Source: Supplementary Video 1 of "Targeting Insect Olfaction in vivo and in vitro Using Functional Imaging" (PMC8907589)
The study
The authors develop preparations for calcium imaging of Drosophila melanogaster antennal olfactory sensory neurons, in the living fly and in antennal tissue taken out of the antenna.

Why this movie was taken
It tests the dissociated preparation. Antennae of adult females were cut, partly digested with papain, and their content was drawn out and embedded in a sodium silicate hydrogel on a glass coverslip. Neurons with the odorant receptor Or22a express the calcium sensor GCaMP6f (brighter when calcium rises). The stimulus is 100 µM ethyl hexanoate, an odour, given in solution; its time of application is not stated. Widefield fluorescence. Left: raw fluorescence in grey (counts, 0-600). Right: change relative to base level, ΔF/F0 in %, colour scale from blue (0) to yellow (150). 101 frames; no clock is printed. The frame interval is not clearly stated for this preparation (5 s is given for the intact antenna). The white bar is unlabelled; it is probably 8 µm, as in the related figure.

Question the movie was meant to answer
Does the GCaMP6f signal of the embedded neurons change during the recording with the odour stimulus, and if so, when and where?

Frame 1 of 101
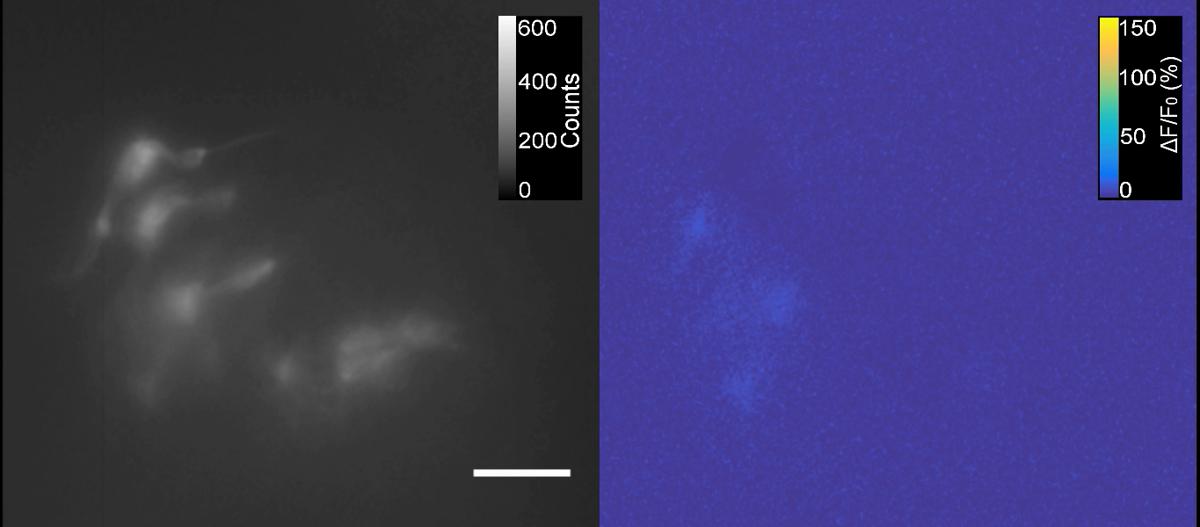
These are Or22a olfactory sensory neurons, bipolar cells that in the intact fly sit in antennal sensilla, with a dendrite reaching into the hair and an axon running to the brain. In the dendrite, Or22a and its co-receptor Orco form a cation channel that the ligand opens directly. From other work, ethyl hexanoate activates Or22a, although the purified odour needed a dilution no weaker than 10^-4 in living flies, so it may be a weaker ligand than older lists suggest [PMC11891828]. Cations, including calcium, enter, the cell depolarises, and voltage-gated channels can add calcium in the soma. GCaMP6f reports the sum. Here the cells have lost their brain connection and probably much of their sensillum lymph, so the test is whether receptor and calcium machinery survive papain and embedding.

The neurons now appear to be at rest. Several somata keep a process, thick near the cell body and in one cell tapering to a fine thread, probably inner and outer dendrite; the uppermost cell also has an opposite, beaded process, perhaps an axon remnant. A blurred cluster lies apart from them. The basal GCaMP6f signal shows the cells express the sensor, but does not prove they are healthy. ΔF/F0 is near zero, except slight elevations over the bead, one soma and a faint process below it, which could be small resting calcium differences, bleaching or focus drift.

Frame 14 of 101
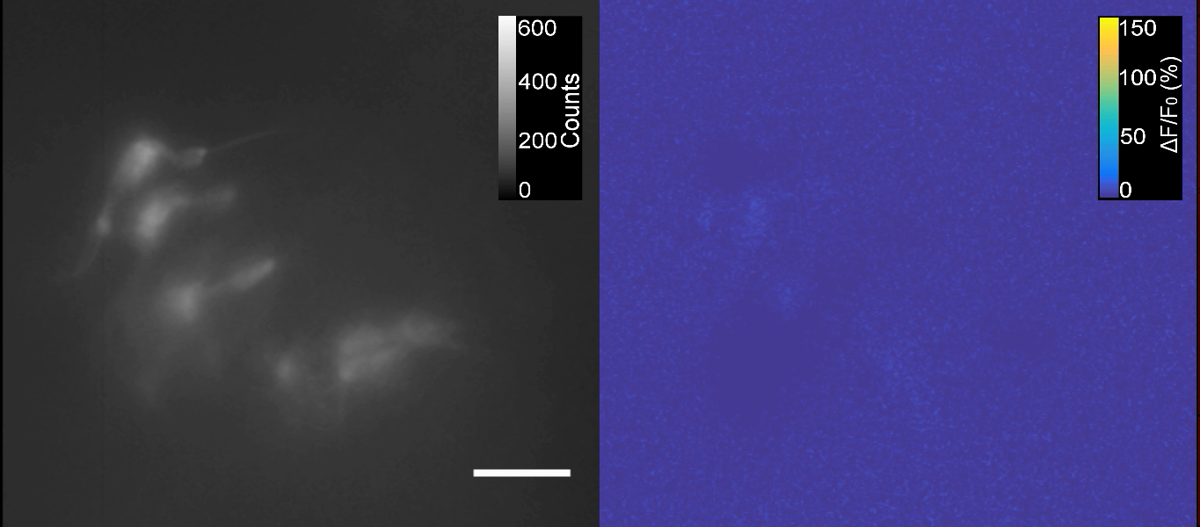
The neurons stay at rest, with no sign that Or22a/Orco channels have opened: no soma or dendrite shows a sustained GCaMP6f rise, and ΔF/F0 stays near the bottom of its scale. The first faint elevations fade by about frame 7. Others then flicker over the second soma, the bead and the third soma, all too weak and unsteady to count as odour responses.

The clearest trend is a slow loss of signal in the faint process and haze below the third soma, which dim in the raw image while ΔF/F0 there sinks to its floor. Uniform bleaching would not pick out one place, so this is probably a small focus shift of an out-of-plane cell, uneven bleaching, or resting calcium settling after handling. From other work, these neurons fire spontaneously, but single spikes may be too small to resolve here. The stretch thus serves as a quiet baseline, whether or not odour has arrived.

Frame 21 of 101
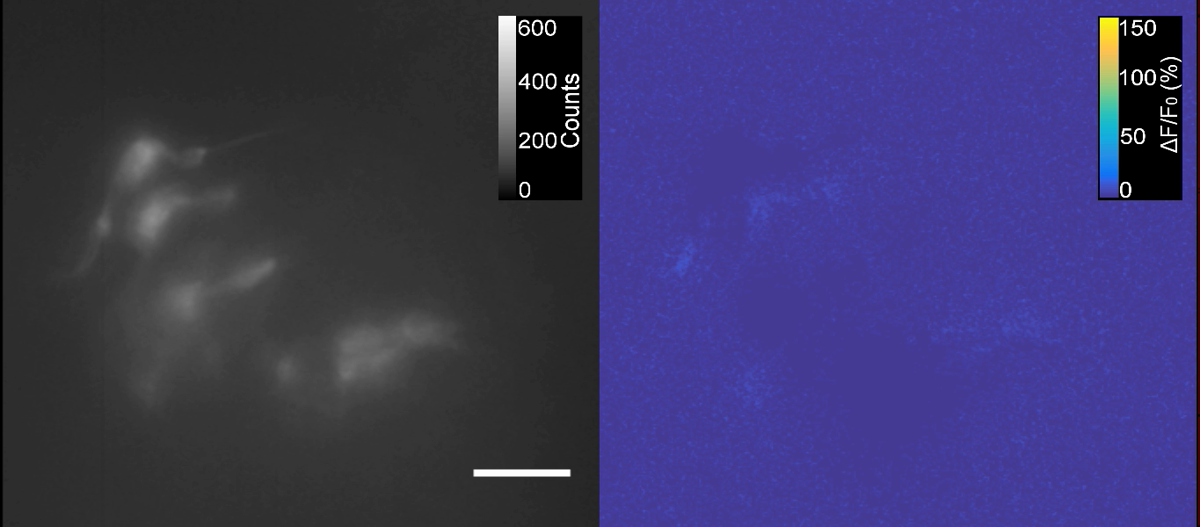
The neurons are still essentially at rest: no cell shows the large GCaMP6f rise expected if many Or22a/Orco channels opened. The second neuron comes closest to activity. Its soma, and more faintly its process, stay slightly elevated from about frame 15 to 20 and then weaken. This could be a little extra spontaneous firing or calcium entry, but it stays near the bottom of the ΔF/F0 scale, and the other somata, which should carry the same receptor, do not join in. The uppermost and third somata instead dim by about 6% in the raw image. ΔF/F0 cannot show this because its scale stops at zero, so any later rise in these cells would at first be underestimated.

By frame 21 faint gains appear in the outer part of the beaded process, the far end of the cluster and the lower end of the faint process below the third soma, while the haze beside the cluster dims. Recovery in that faint process argues against bleaching as the main cause of its earlier loss. Opposite changes in blurred, out-of-plane parts fit a small focus or gel shift better, though local calcium changes remain possible.

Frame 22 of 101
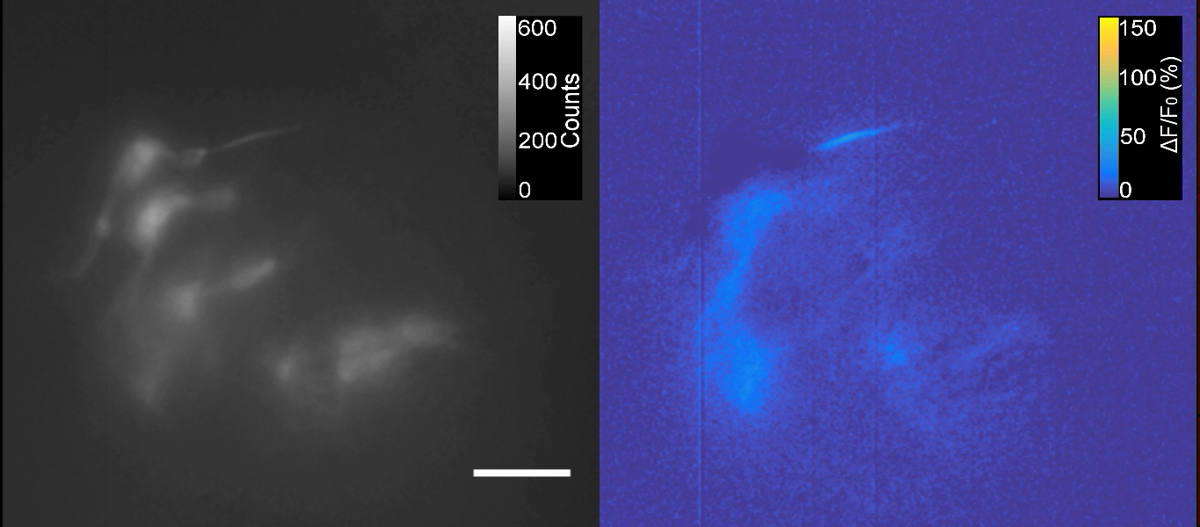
An abrupt change breaks the baseline, and it starts largely where Or22a/Orco channels are expected, in an outer dendrite. Within one frame the uppermost neuron's fine thread gains about 30% ΔF/F0; above the surrounding glow its own signal rises about two and a half times, evenly along its length and without becoming narrower. Refocusing should thin the thread as it brightened, so calcium entry is the better explanation, and its greater visible length probably follows from the brightening. The second soma and the faint process below the third soma gain about 20-25%, with a strand between them coming into view, and a small body beside the cluster rises weakly. The inner dendrites of the uppermost and third neurons do not yet stand out further from the haze, and the uppermost soma dims slightly more. That order fits ligand opening channels in the outer dendrite first.

The preparation also moves. Relative to a fixed camera line, the tissue is displaced sideways by about 0.3 µm in this frame if the bar is 8 µm, which explains the paired lines in ΔF/F0. Adding solution probably jolted the gel, perhaps as odour arrived, so focus may contribute to the new strand and the faint spread into cell-free gel.

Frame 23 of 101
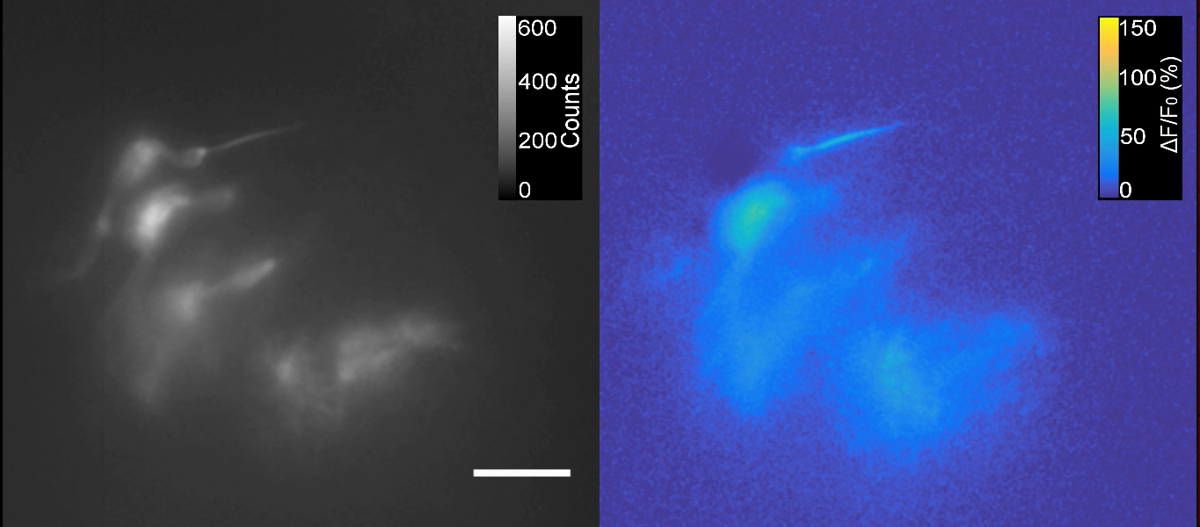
Calcium is now probably rising in most of these neurons, as expected if ethyl hexanoate has reached them and opened Or22a/Orco channels. The second soma brightens in place, and its ΔF/F0 climbs to roughly 70%, far above the earlier flicker. The third neuron and its process, weak one frame ago, join at about 25%, and the cluster reaches about 40% around its small body. The brief sideways displacement has already been undone while the rise grows, which favours calcium over a single jolt, although newly visible strands in the cluster suggest that focus still contributes. Much of the halo in the gel is probably out-of-focus light from the cells.

In the uppermost neuron, the outer dendrite reaches about 45%, close to four times its starting signal above the local glow, and the thickening at its base now lights up one frame behind it. The soma also brightens, by about 9% over the last frame in the raw image. ΔF/F0 hides this because the soma had dimmed below its reference level beforehand. Calcium is therefore not confined to the dendrite. The sequence from outer dendrite to inner dendrite and soma fits receptor current that depolarises the cell body. The stagger between cells could reflect uneven odour diffusion or differing cell health.

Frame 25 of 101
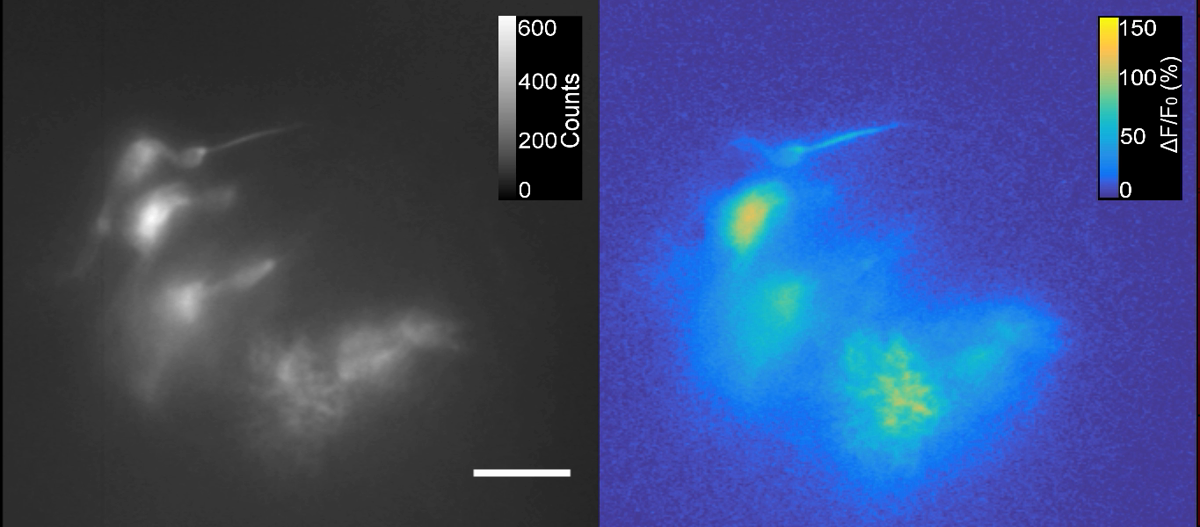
The response is now strong and shared: calcium keeps rising in several neurons while the cells hold position, which makes Or22a/Orco opening by ethyl hexanoate the best explanation. The second soma leads, gaining most by frame 24 and reaching about 110% ΔF/F0. The third soma follows at about 75%, after lagging in frame 23. Its inner dendrite had almost finished rising by frame 24, near 30%, while the soma still climbs, so voltage-gated entry may add to the somatic signal.

The uppermost neuron shows the same order. Its outer dendrite has reached a plateau near 45%, its basal thickening about 60%, and its soma is still rising, now about 20% brighter than at frame 22, although ΔF/F0 shows only 10-15% because the soma started below its reference level. This fits excitation that begins in the outer dendrite and reaches the cell body within a few frames.

The cluster resolves into a fine network with peaks near 100%. These may be branched outer dendrites filling with calcium; in electron microscopy a fully traced Or22a-type neuron of the ab3 sensillum had 83 outer-dendrite branches [PMC8410077]. Their appearance in the raw image could also reflect a focus shift.

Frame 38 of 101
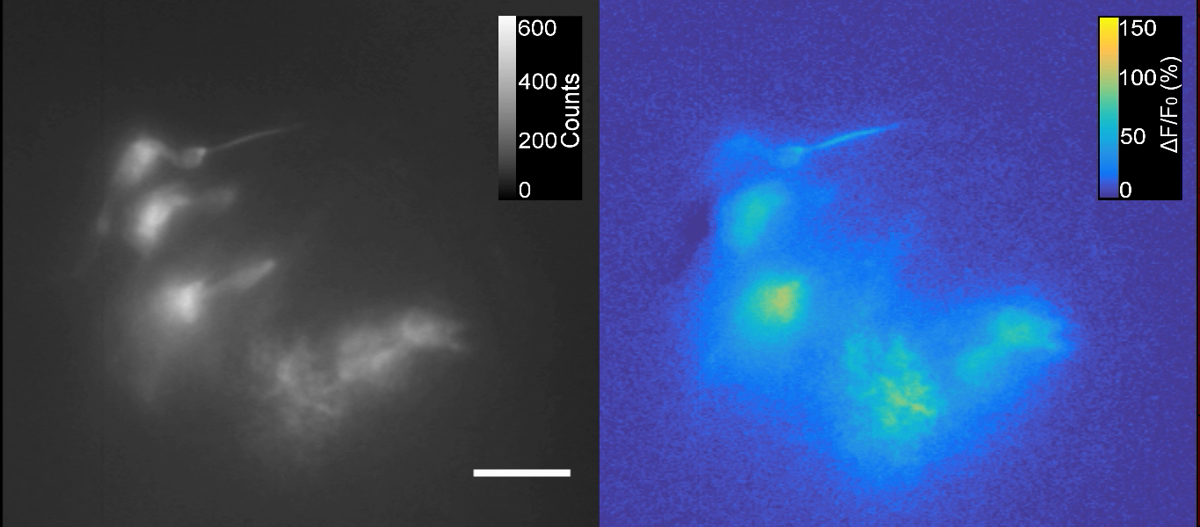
The neurons pass their calcium peaks and begin to recover, each on its own schedule. The second soma tops out near 115% ΔF/F0 around frames 26-27, then falls to about 60%. The third peaks around frames 29-31 at about 110%, and is still near 95%. The uppermost soma is slowest: it peaks around frames 32-34 at only about 25%, though some 35% above its brightness at frame 22, and then eases. In the cluster, the network fades from about frame 27, while the elongated part peaks later and its far end stays raised. Calcium extrusion and uptake into stores probably now outpace entry, as Or22a/Orco currents adapt or odour thins out. From other work, the sodium/calcium exchanger CALX sits mainly in the outer dendrites and is almost absent from somata [PMC6038709], so the cell bodies may rely more on pumps and stores. The unequal decay suggests differences in local odour or cell health more than one shared focus shift.

The uppermost neuron's outer dendrite slips only from about 45% to just under 40%, consistent with channels still open. Its soma's gain is its own, because it stands out from the neighbouring glow. The beaded process dims and falls below baseline, probably through a focus or gel shift, so drift still colours small changes.

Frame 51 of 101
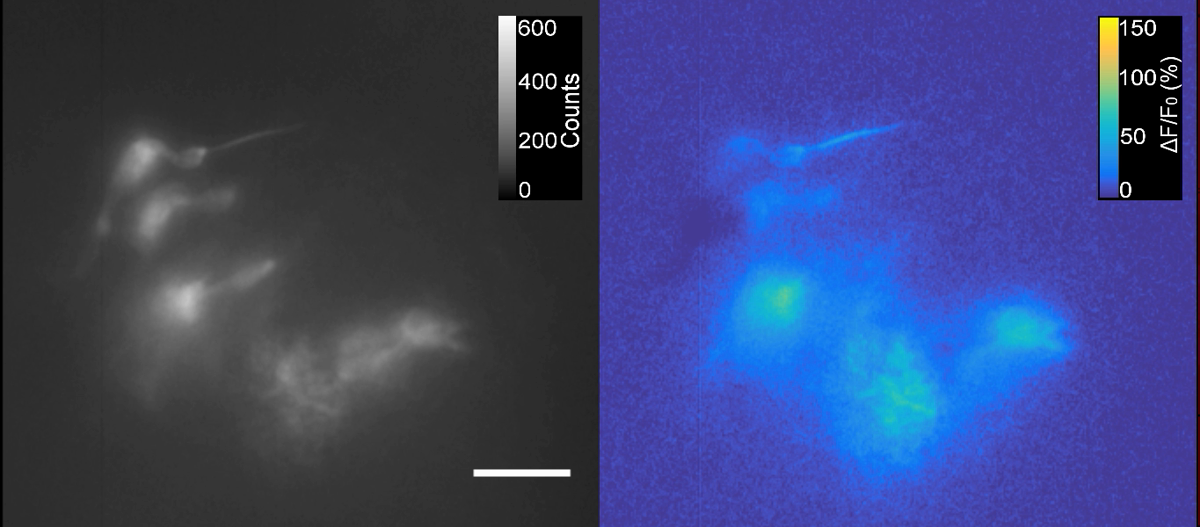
The neurons keep clearing calcium, still at very different rates, so recovery seems to be set cell by cell. The second soma empties fastest: its ΔF/F0 falls from about 60% to near 25% by frame 47, then levels off. Its inner dendrite does not fall with it and stays at about 20%, now nearly matching the soma. This could mean that voltage-gated entry in the soma has largely ended while some Or22a/Orco current continues in the dendrite, though a small focus change could also hold the dendritic signal up.

The third soma declines slowly and is still near 80%, so it may clear calcium poorly or remain more strongly driven. In the cluster the network fades to about 65% and the middle elongated part loses much of its gain, while the far end holds near 60%. In the uppermost neuron the outer dendrite weakens only slightly, to about 35%, while its basal thickening and soma lose more of their gains, so here too the receptor-bearing part keeps its signal longest. The below-baseline patch beside the second soma widens, so drift or bleaching may exaggerate some of the decay nearby.

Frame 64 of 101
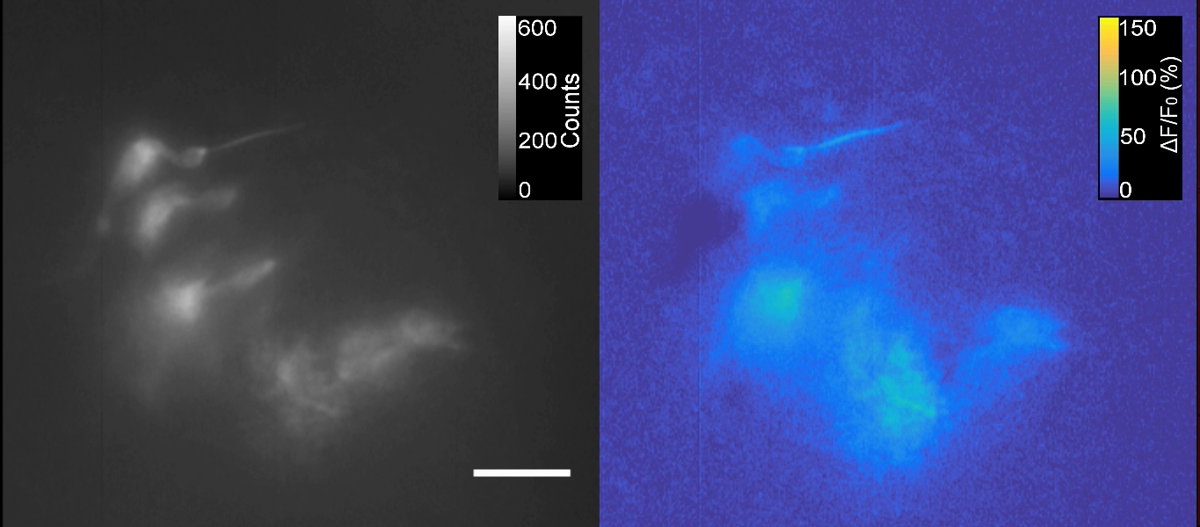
The neurons are now in a slow, late phase of calcium clearance, and no soma settles at its starting level. The far end of the cluster recovers most: its ΔF/F0 drops from about 60% to about 40% by frame 55, then eases to about 30%. Its delayed fall resembles the second soma's earlier one, as if each cell's extrusion catches up with entry at its own time. The third soma slips from about 80% to 65%, while the network, including its fine strands, loses only about 10%.

The second soma and its dendrite stay near 20%, and the uppermost outer dendrite near 33%. Such plateaus would fit a small, non-adapting Or22a/Orco current if odour remains in the gel, but a lasting focus offset from the jolt could also leave them. The second soma and the uppermost soma even regain about 5% together by about frame 61, and the below-baseline patch beside them shrinks around frames 55-57 and then enlarges again. Such shared reversals in neighbours fit gel or focus movement better than bleaching alone.

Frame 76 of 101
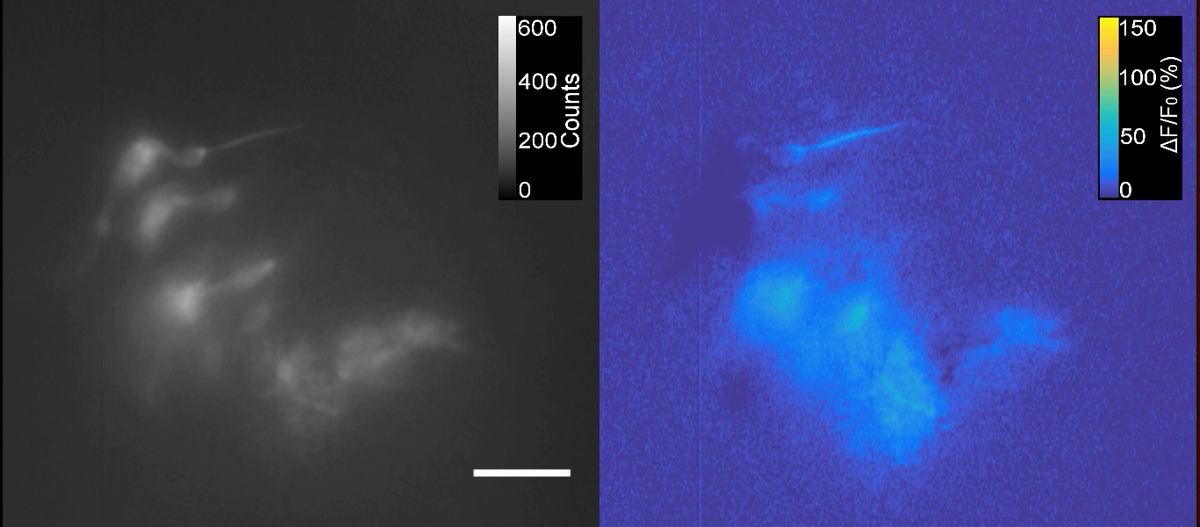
Most neurons continue to clear calcium, but gel or focus movement now seems to shape the signal more strongly. The third soma falls from about 65% to nearly 50% ΔF/F0 and the network loses a similar amount, in line with slow extrusion. The second soma leaves its plateau and sinks almost to baseline, as does the uppermost soma, while the below-baseline patch spreads over both. That shared, neighbouring loss looks more like drift than simultaneous calcium clearance.

Against the trend, a small body between the third neuron's dendrite and the network climbs to about 50% by frame 72 and largely holds. It stands out ever more clearly from the haze in the raw image, and a second, fainter spot below the third soma begins to do the same. This could be a late calcium rise in another cell or that cell coming into focus. The cluster's far end regains about 10% around frames 68-72, then falls to about 20%.

The uppermost outer dendrite stays near 30% and the second neuron's inner dendrite near 20%, so a lasting receptor current remains possible, though unproven.

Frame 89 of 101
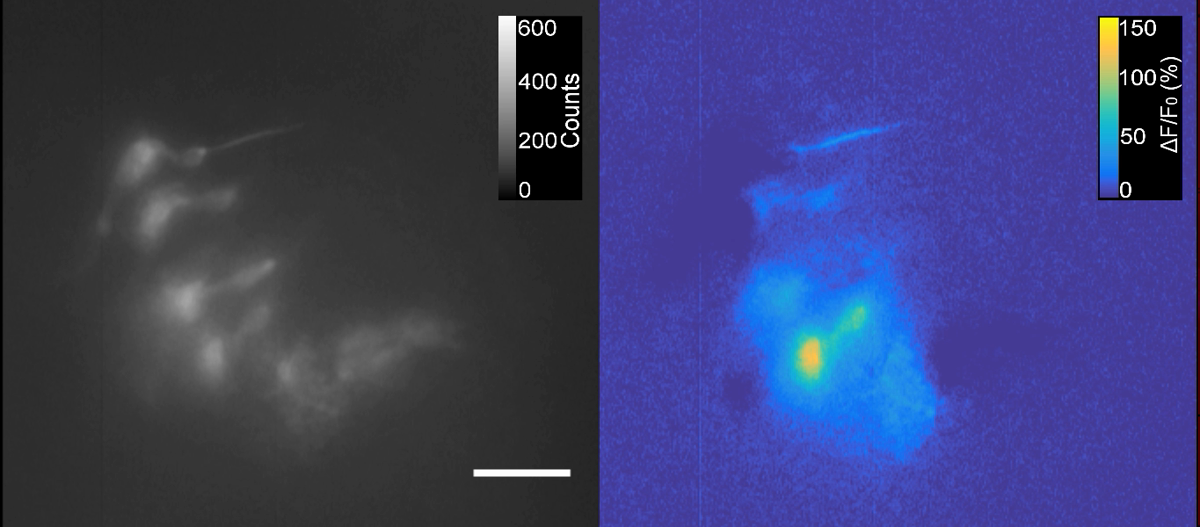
A further neuron now loads with calcium while its neighbours keep clearing it. The late small body turns out to be probably this cell's inner dendrite, because a soma emerges below the third one and a bridge joins the two. The dendrite was already near 50% ΔF/F0; the soma gains slowly from about frame 78 and steeply from about frame 83, overtakes the dendrite by frames 85-87 and reaches about 100-115%, with the dendrite near 75%. That order fits entry through Or22a/Orco in the dendrite, then voltage-gated entry in the soma.

The soma keeps nearly the same apparent width, about 2 µm if the bar is 8 µm, while it brightens from about frame 82, so it is not simply sharpening into focus. Together with a fading third soma beside it (now about 40-45%), this favours calcium. Being so late, it could be odour arriving slowly, a spontaneous burst, or failing calcium control in a damaged cell; the movie cannot separate these.

The network eases to about 35%, and the cluster's elongated part falls below baseline, beyond simple recovery, probably through drift or bleaching. The uppermost outer dendrite stays raised, near 30%.

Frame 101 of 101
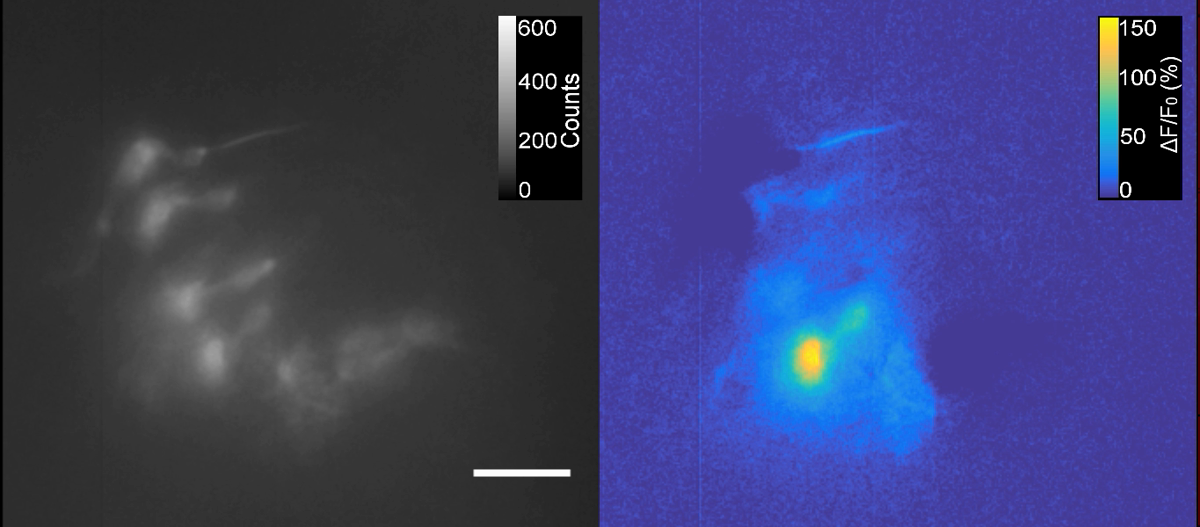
The late neuron finishes loading its soma with calcium and then holds it, while its dendrite has already begun to decline. Somatic ΔF/F0 climbs to near 145% by about frames 95-97 and levels off, whereas the dendrite slips from nearly 80% to about 70%. Entry into the soma, probably voltage-gated or released from stores, now seems to balance extrusion while receptor current wanes. A signal raised for over 20 frames makes a brief spontaneous burst less likely, but late odour arrival and failing calcium control remain open.

The third soma eases to about 30% and the network slightly. The faint process below the third soma regains about 10-20%, either from the late neuron's glow or from a further shift in focus. By frame 101 the below-baseline area reaches the base of the uppermost outer dendrite, whose thread stays just under 30%, so drift or bleaching is still growing.

Overall, GCaMP6f rises from frame 22, outer dendrite before soma in the uppermost neuron, staggered across most cells and with slow, incomplete recovery. This fits working Or22a/Orco neurons, but without the odour time or a solvent control the movie cannot prove it.

